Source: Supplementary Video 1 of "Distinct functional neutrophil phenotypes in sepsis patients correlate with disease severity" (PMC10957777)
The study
The authors isolate neutrophils from intensive-care sepsis patients and healthy donors, inject them into a microfluidic chip lined with primary human lung microvascular endothelial cells, and compare how they interact with the endothelium with or without cytomix (TNF-α, IL-1β, IFN-γ).

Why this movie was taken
It illustrates the assay. The opening still shows the chip: vascular channels and a tissue compartment, connected by a 3 µm porous structure (labelled "3 µm tall pillars"); in the inset, endothelial F-actin is green (phalloidin) and nuclei blue (Hoechst). Later footage shows neutrophils labelled with the fluorescent dye CFDA SE (white) over a grey view of the channels. The endothelium is activated; in cytomix experiments the chip was treated for 4 h and the chemoattractant fMLP put in the tissue compartment. Neutrophils enter at 1 µL/min. The paper's assays last 60 min, with migration imaged every 5 min; the donor and this movie's timing and scale are not stated. The movie is edited from several parts.

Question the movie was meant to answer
How do neutrophils behave in the channels and around the tissue compartment, and where are they found over time?

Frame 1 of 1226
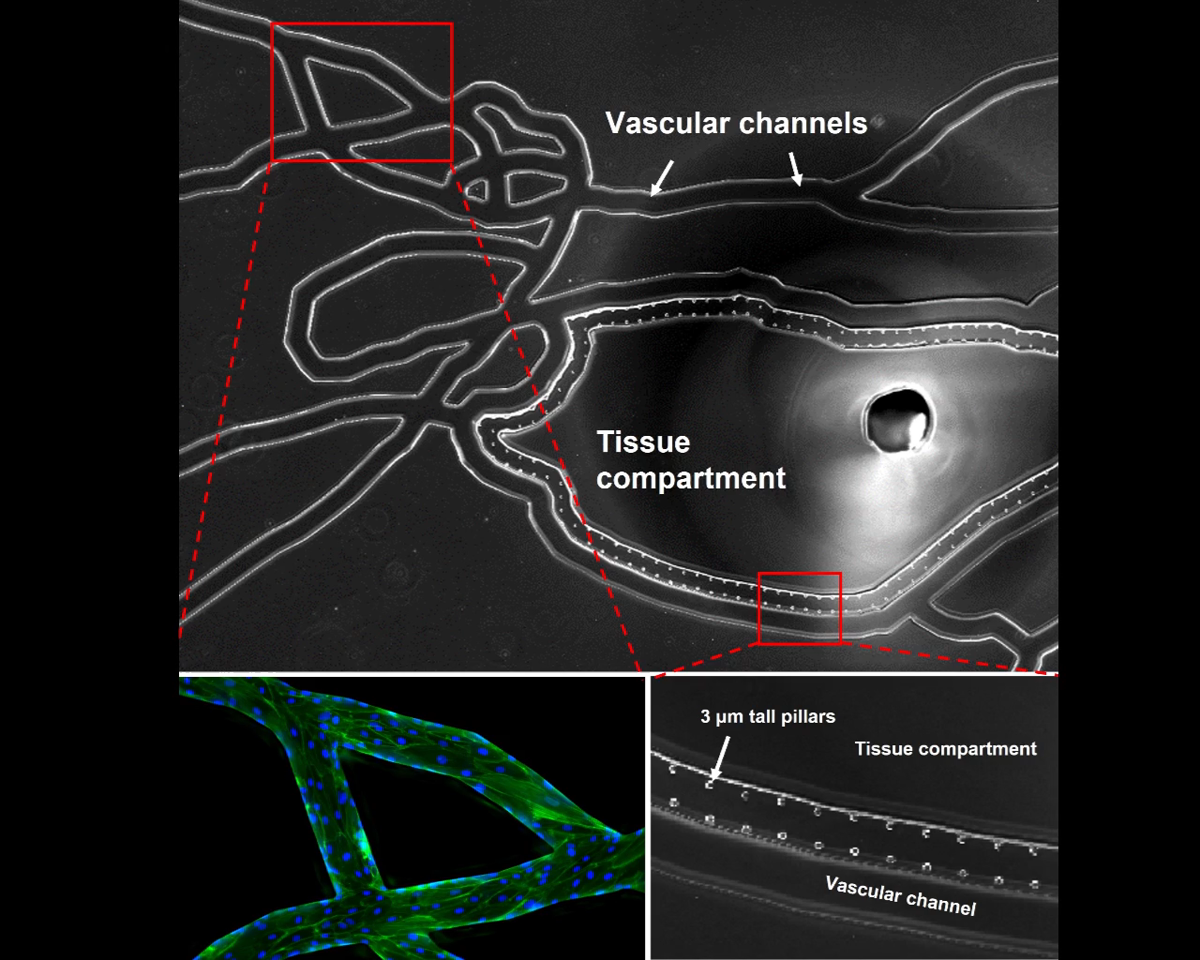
Human lung microvascular endothelial cells line a branching network of channels that stands in for small vessels, and the network wraps around a tissue compartment. Between the two runs a narrow barrier set with rows of pillars, its openings only 3 µm high. A neutrophil is normally about 8–10 µm across, so to cross it must leave the endothelium and deform its body and lobed nucleus.

In inflamed vessels, cytokines such as TNF-α and IL-1β make endothelium display selectins, ICAM-1 and chemokines. Flowing neutrophils then roll, arrest through integrins and crawl to an exit. Here fMLP in the tissue compartment can add a directional cue, sensed through formyl peptide receptors. The assay asks how far neutrophils get along this sequence, and whether sepsis or cytomix changes it.

For now this is a still of the stage, with no neutrophils evident. In the stained inset, nuclei are spread through every branch and junction, and phalloidin shows F-actin bundles running mostly along the channels, consistent with a continuous lining, probably elongated by confinement or flow. That staining shows cell coverage; it cannot tell us whether the endothelium is activated or how tight its junctions are.

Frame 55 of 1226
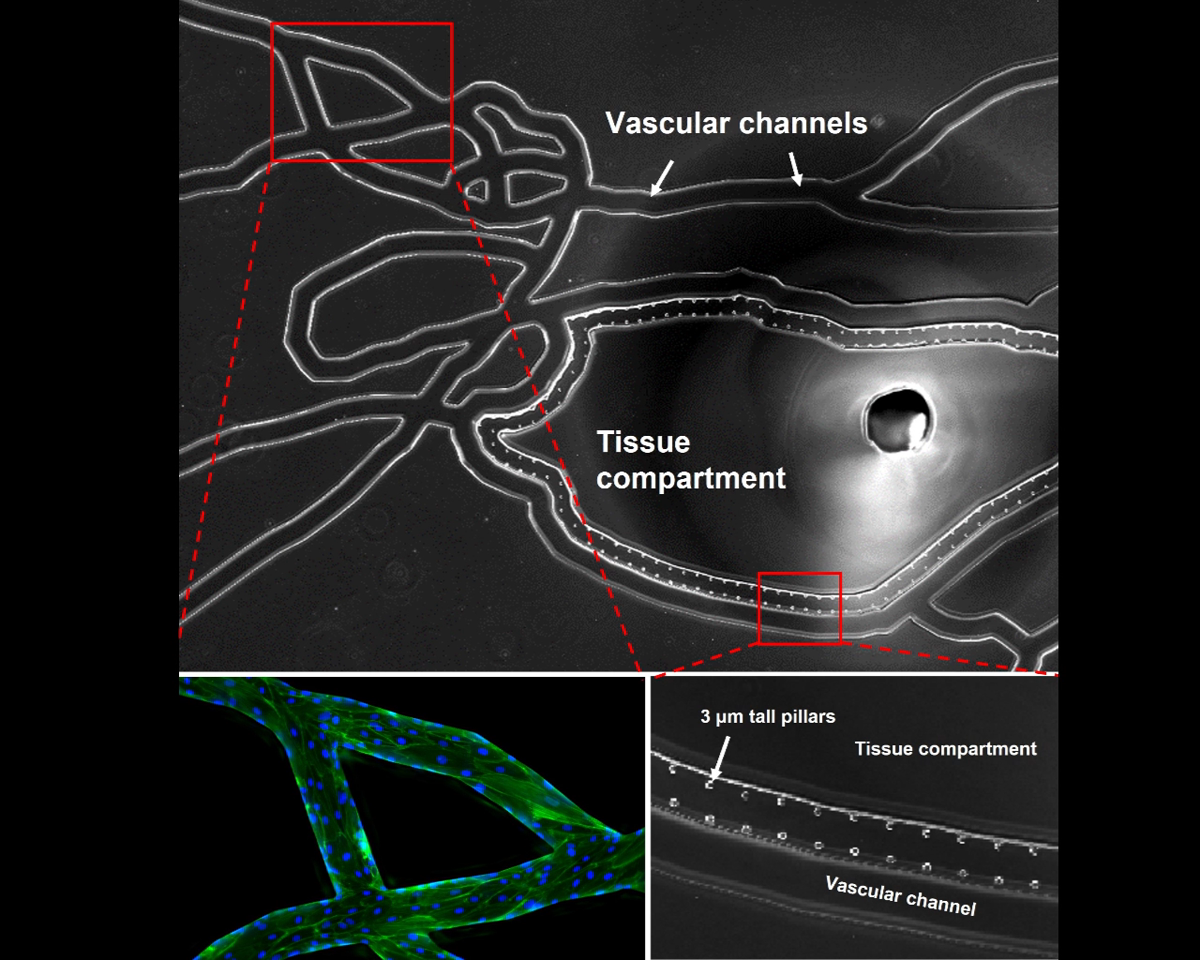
The endothelium and the chip show no change over this interval. Every channel, pillar and stained nucleus stays where it was, because the movie is still holding its opening picture. No biological time can be read from it, and the lack of movement does not mean that cells are resting or that flow has stopped.

No neutrophils can be recognised in the channels, among the pillars or in the tissue compartment, so adhesion and migration have yet to be shown. The layout does set out what to look for: a neutrophil held in a channel would point to capture by the endothelium, one among the pillars would be part-way through the barrier, and one beyond them would have completed the crossing.

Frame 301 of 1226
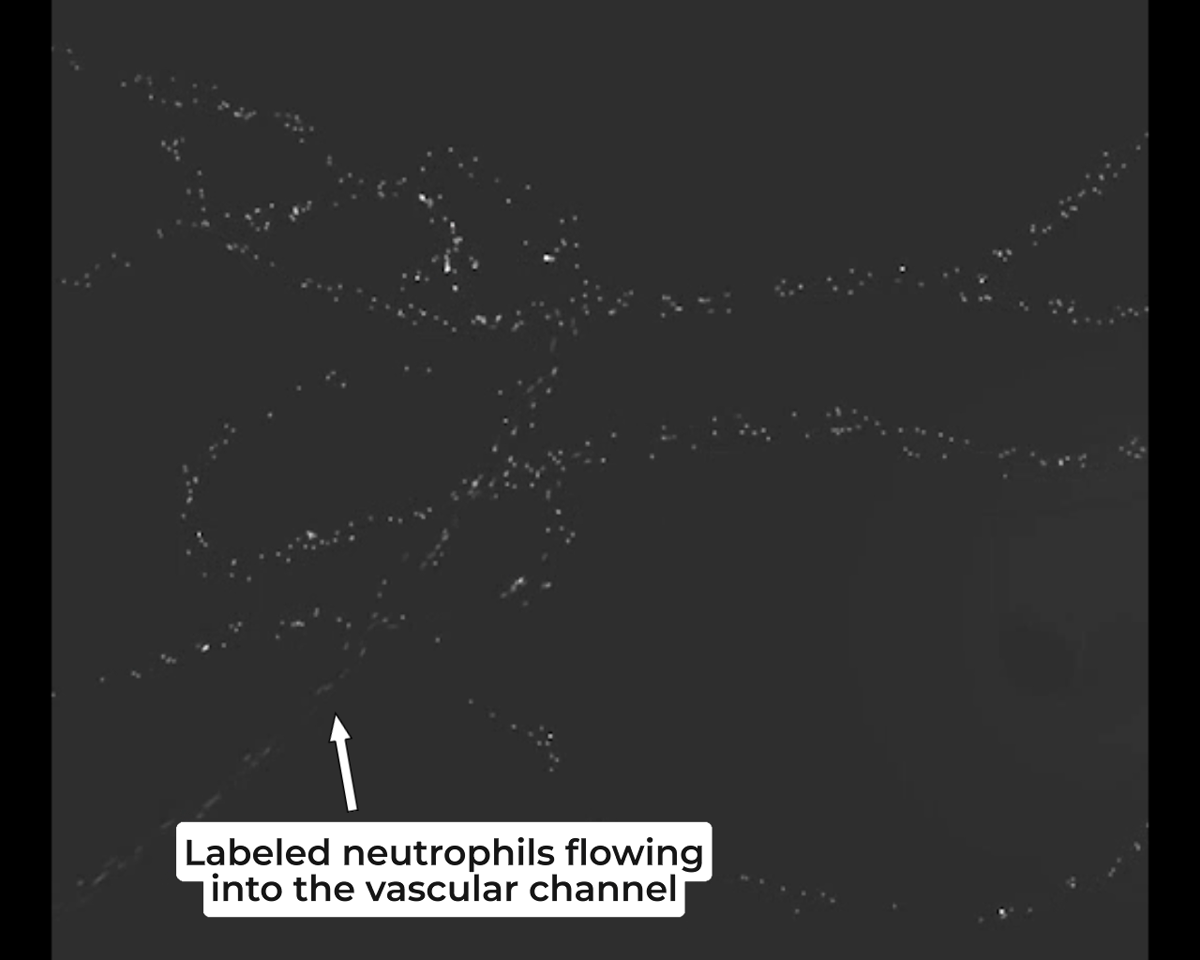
Neutrophils are now in the vascular network, carried by flow through some branches while probably lingering or adhering in others. In the inlet channel marked by the arrow, and in the connecting branches beyond it, cells appear as faint streaks along the channel axis because they move during the exposure. In most other branches they are compact, sharp spots, so they are slow or stopped. Selectin tethering and integrin arrest on ICAM-1 could hold them there, but weak flow in side branches would look the same in one frame. The brighter clumps in the tight cluster of small loops could reflect adhesion, crowding or slow flow.

CFDA SE, cleaved by esterases and bound to cell proteins, reports position, not activation. Neutrophils also occupy the channels beside the tissue compartment, but none is evident in its interior, so no completed crossing is shown. The movie has cut to a network already populated, so the first arrivals were not seen.

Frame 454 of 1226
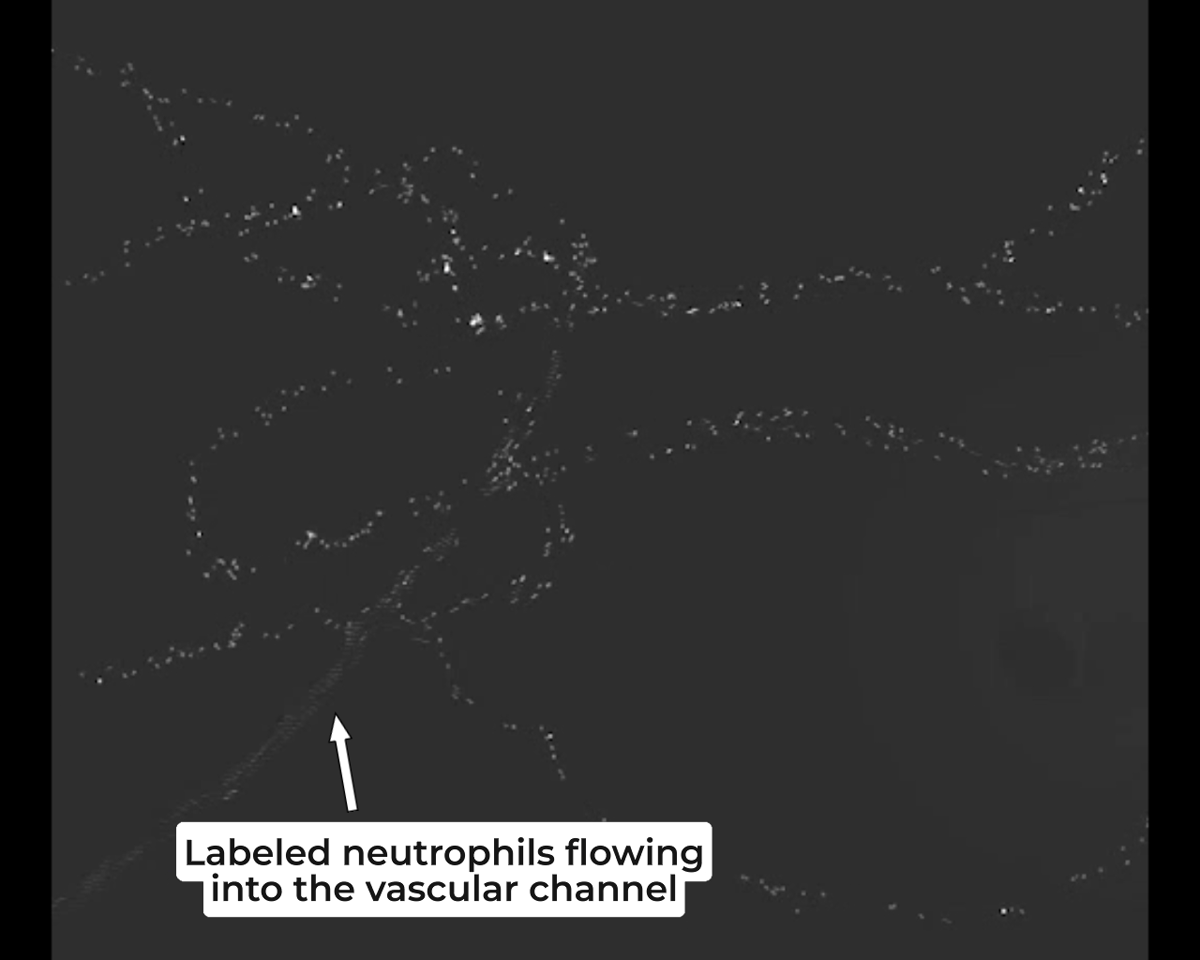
Flow keeps delivering neutrophils, and the endothelium is holding many more of them than its few bright clumps suggest. Cells in the inlet streak past and none settles there. In the side branches most cells travel outward from the junctions, but roughly a quarter of the cells visible at any moment keep their exact places. These are scattered through the small loops, the large curved loop and both flanking channels, and most are dim single cells. Because the moving cells are replaced again and again, the held ones are still a small share of all that pass.

Some captures can be followed. In the upper flanking channel two cells creep away from the central junction, stop and stay; in the lower one a cell slows gradually before it halts. That order fits selectin-supported rolling ending in integrin arrest on activated endothelium, although trapping at a narrow site is possible. Held spots rise from about 110 to about 135 as arrests outnumber releases.

A clump at the lower edge of the small loops roughly doubles in brightness and keeps the gain, so neutrophils have probably joined cells already held there. No neutrophil is evident inside the tissue compartment.

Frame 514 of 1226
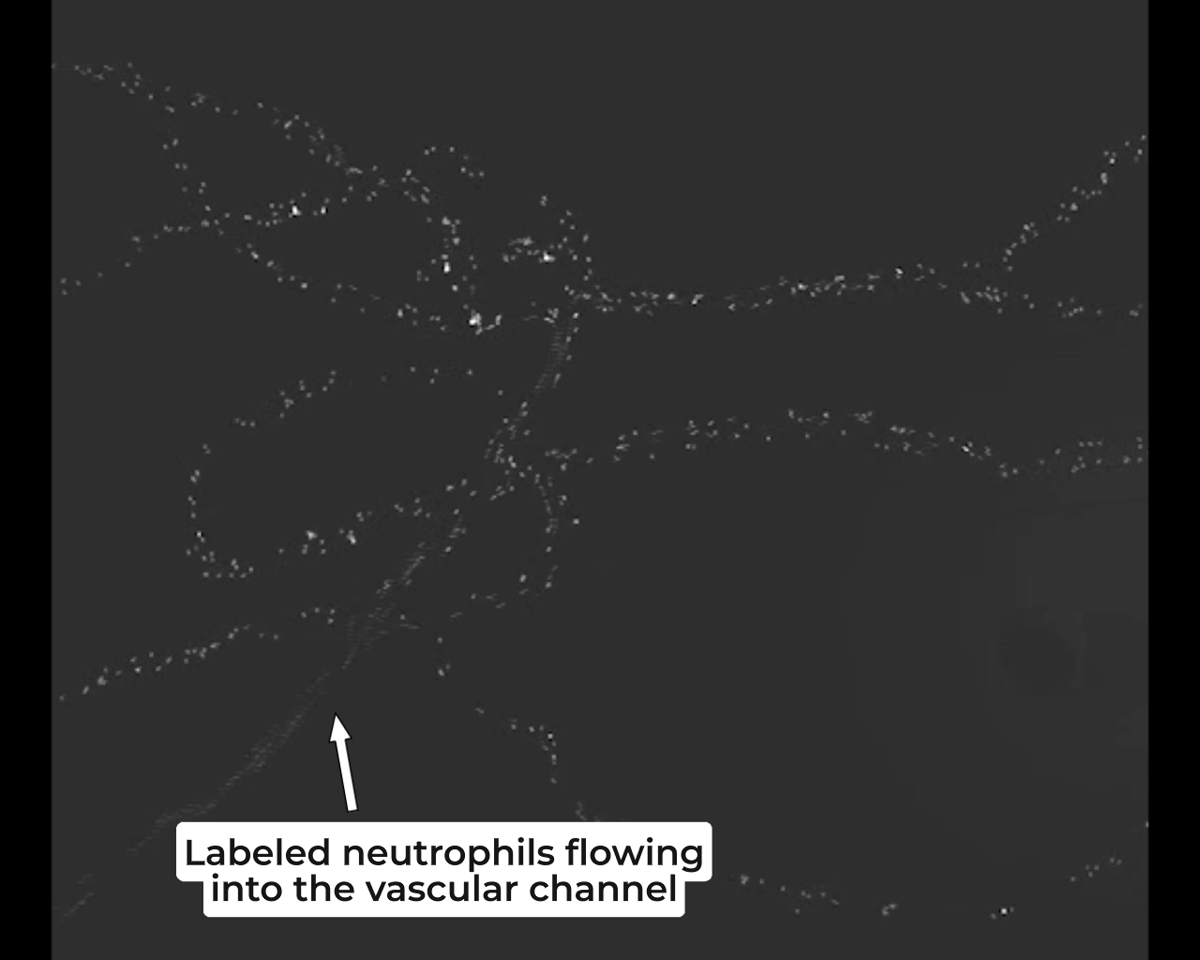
Neutrophil supply far exceeds capture, yet the held population keeps growing slowly. Besides the bright spots in the small loops and the curved branch, dim single cells in every side branch hold their positions while neighbouring cells are replaced, so these are stable holds rather than brief pauses. Few are released, and in the upper flanking channel another creeping cell stops and stays. The clump at the lower edge of the small loops keeps the brightness it gained earlier, which means that the neutrophils that joined it were retained and were not just passing over it.

Neutrophils arrive in loose bunches: the inlet stream thickens and thins, and the gap at the start of the branch beside the tissue compartment fills. In blood, red cells push leukocytes toward the wall; isolated neutrophils probably lack much of that help, which could limit capture in the fast channels. No neutrophil is evident inside the tissue compartment.

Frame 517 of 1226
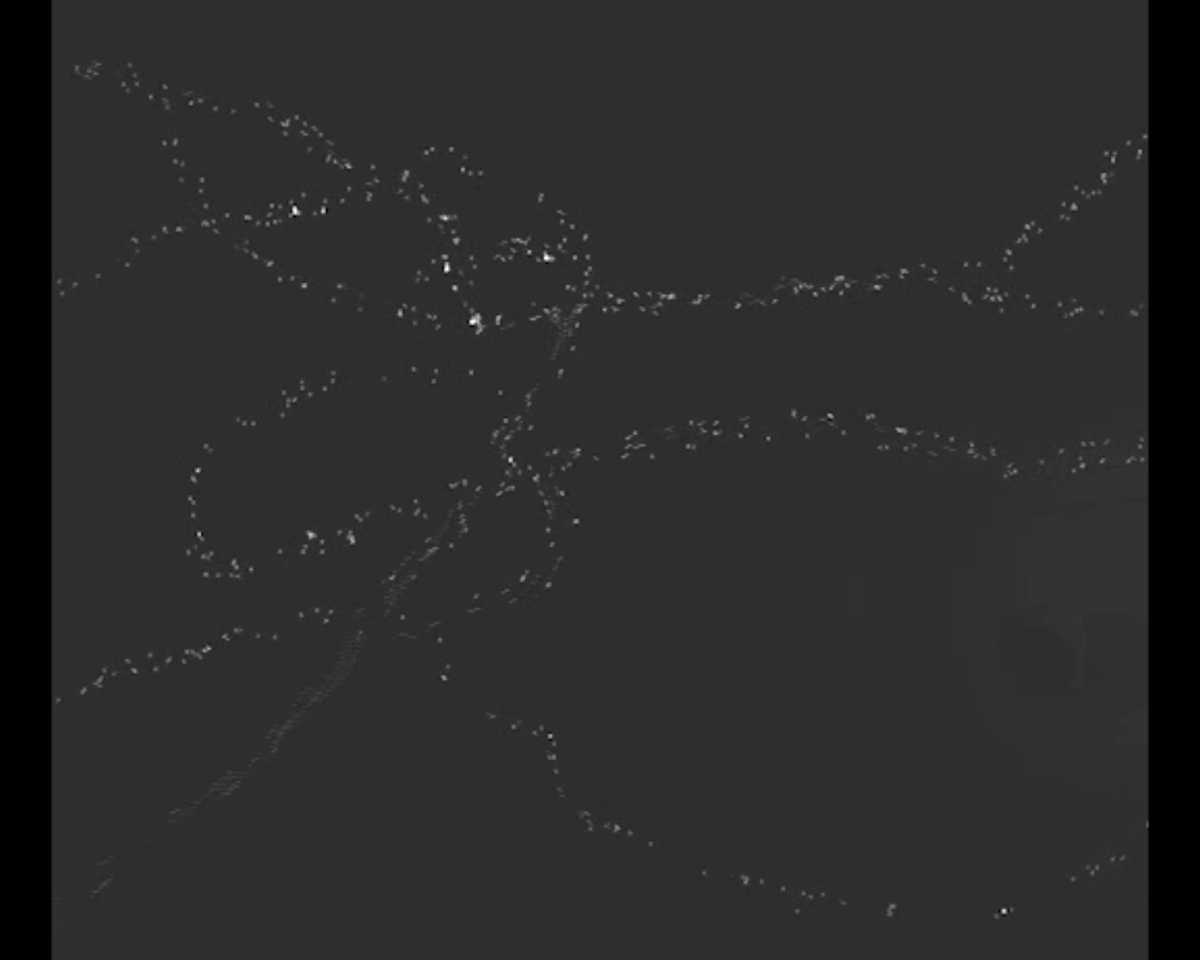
The interval is very short, and it separates neutrophils by speed without any new capture or crossing. In the inlet channel the streaked pattern is completely rearranged, so these cells are still moving with fast flow. In the side branches, many compact cells hold their place or shift by less than about a cell diameter, including those in the curved loop and the branches on either side of the inlet.

Those small steps fit slow perfusion or rolling, where selectin bonds form and break at the endothelial surface; a cell that stays put over so short a time is not shown by this interval alone to be firmly arrested. The cells that have held position since the earlier notes, dim as well as bright, remain the best candidates for integrin-mediated adhesion. Branching divides the flow, so shear is probably lower in these side branches, giving neutrophils longer to sample the endothelium. The tissue compartment still contains no evident neutrophils.

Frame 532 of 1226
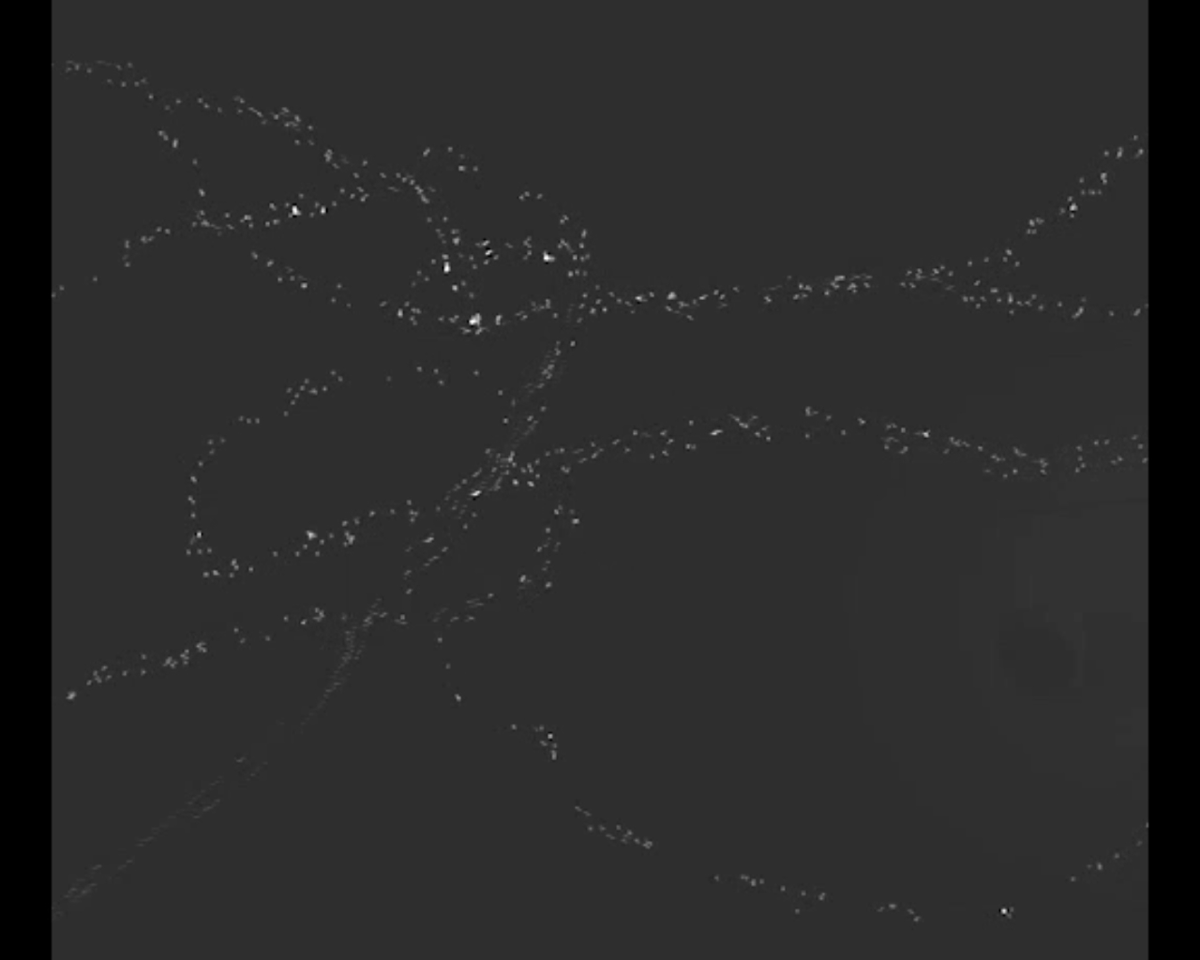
A bunch of neutrophils passes from the inlet into the connecting branches, and the endothelium shows no clear new capture from it. The inlet stream thins behind the bunch while the central junction and the branch leading on to the cluster of small loops fill with streaked cells, so local supply rises and falls as the suspension arrives unevenly.

Held and moving neutrophils are mixed in every side branch. In the branches along the tissue compartment the moving cells are rearranged around others that do not shift, and in the large curved loop held cells sit among very slow ones. Such slow cells could be in low-shear flow or on selectin bonds; those fixed since earlier are better explained by integrin adhesion.

The bright cells in the small loops stay fixed as others pass, as does one in the channel skirting the tissue compartment, and so do many dimmer single cells. Holding beside the compartment is not migration towards fMLP, and no neutrophil is evident inside it.

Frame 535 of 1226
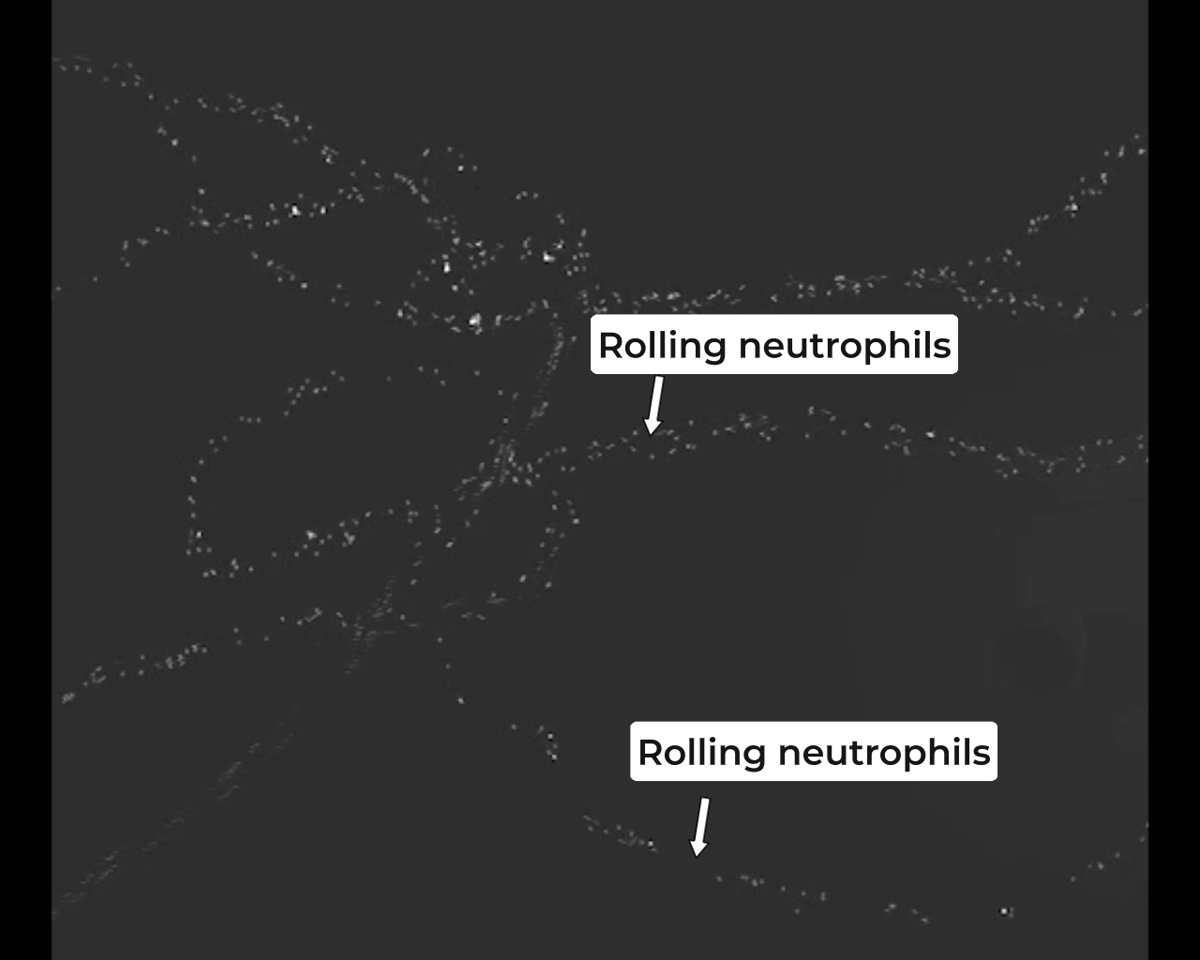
Neutrophils in the two channels flanking the tissue compartment creep along the endothelium, and the authors' labels now identify this as rolling. Several compact cells in both channels shift slightly along the channel, away from the central junction, while keeping their grouping, and others barely move. Over the same short interval, the streaked cells in the inlet are completely rearranged.

In inflamed vessels, rolling depends on PSGL-1 and other neutrophil ligands binding endothelial P- and E-selectin. Bonds form at the front of the cell and break at the rear, slowing it enough to sense chemokines before integrins arrest it. The label favours rolling over the slow perfusion I kept open, but these small steps alone cannot separate them without the local fluid speed.

The bright cell in the lower flanking channel stays fixed as nearby cells advance, consistent with firm adhesion or trapping. Rolling follows the channel, and no neutrophil is evident inside the tissue compartment.

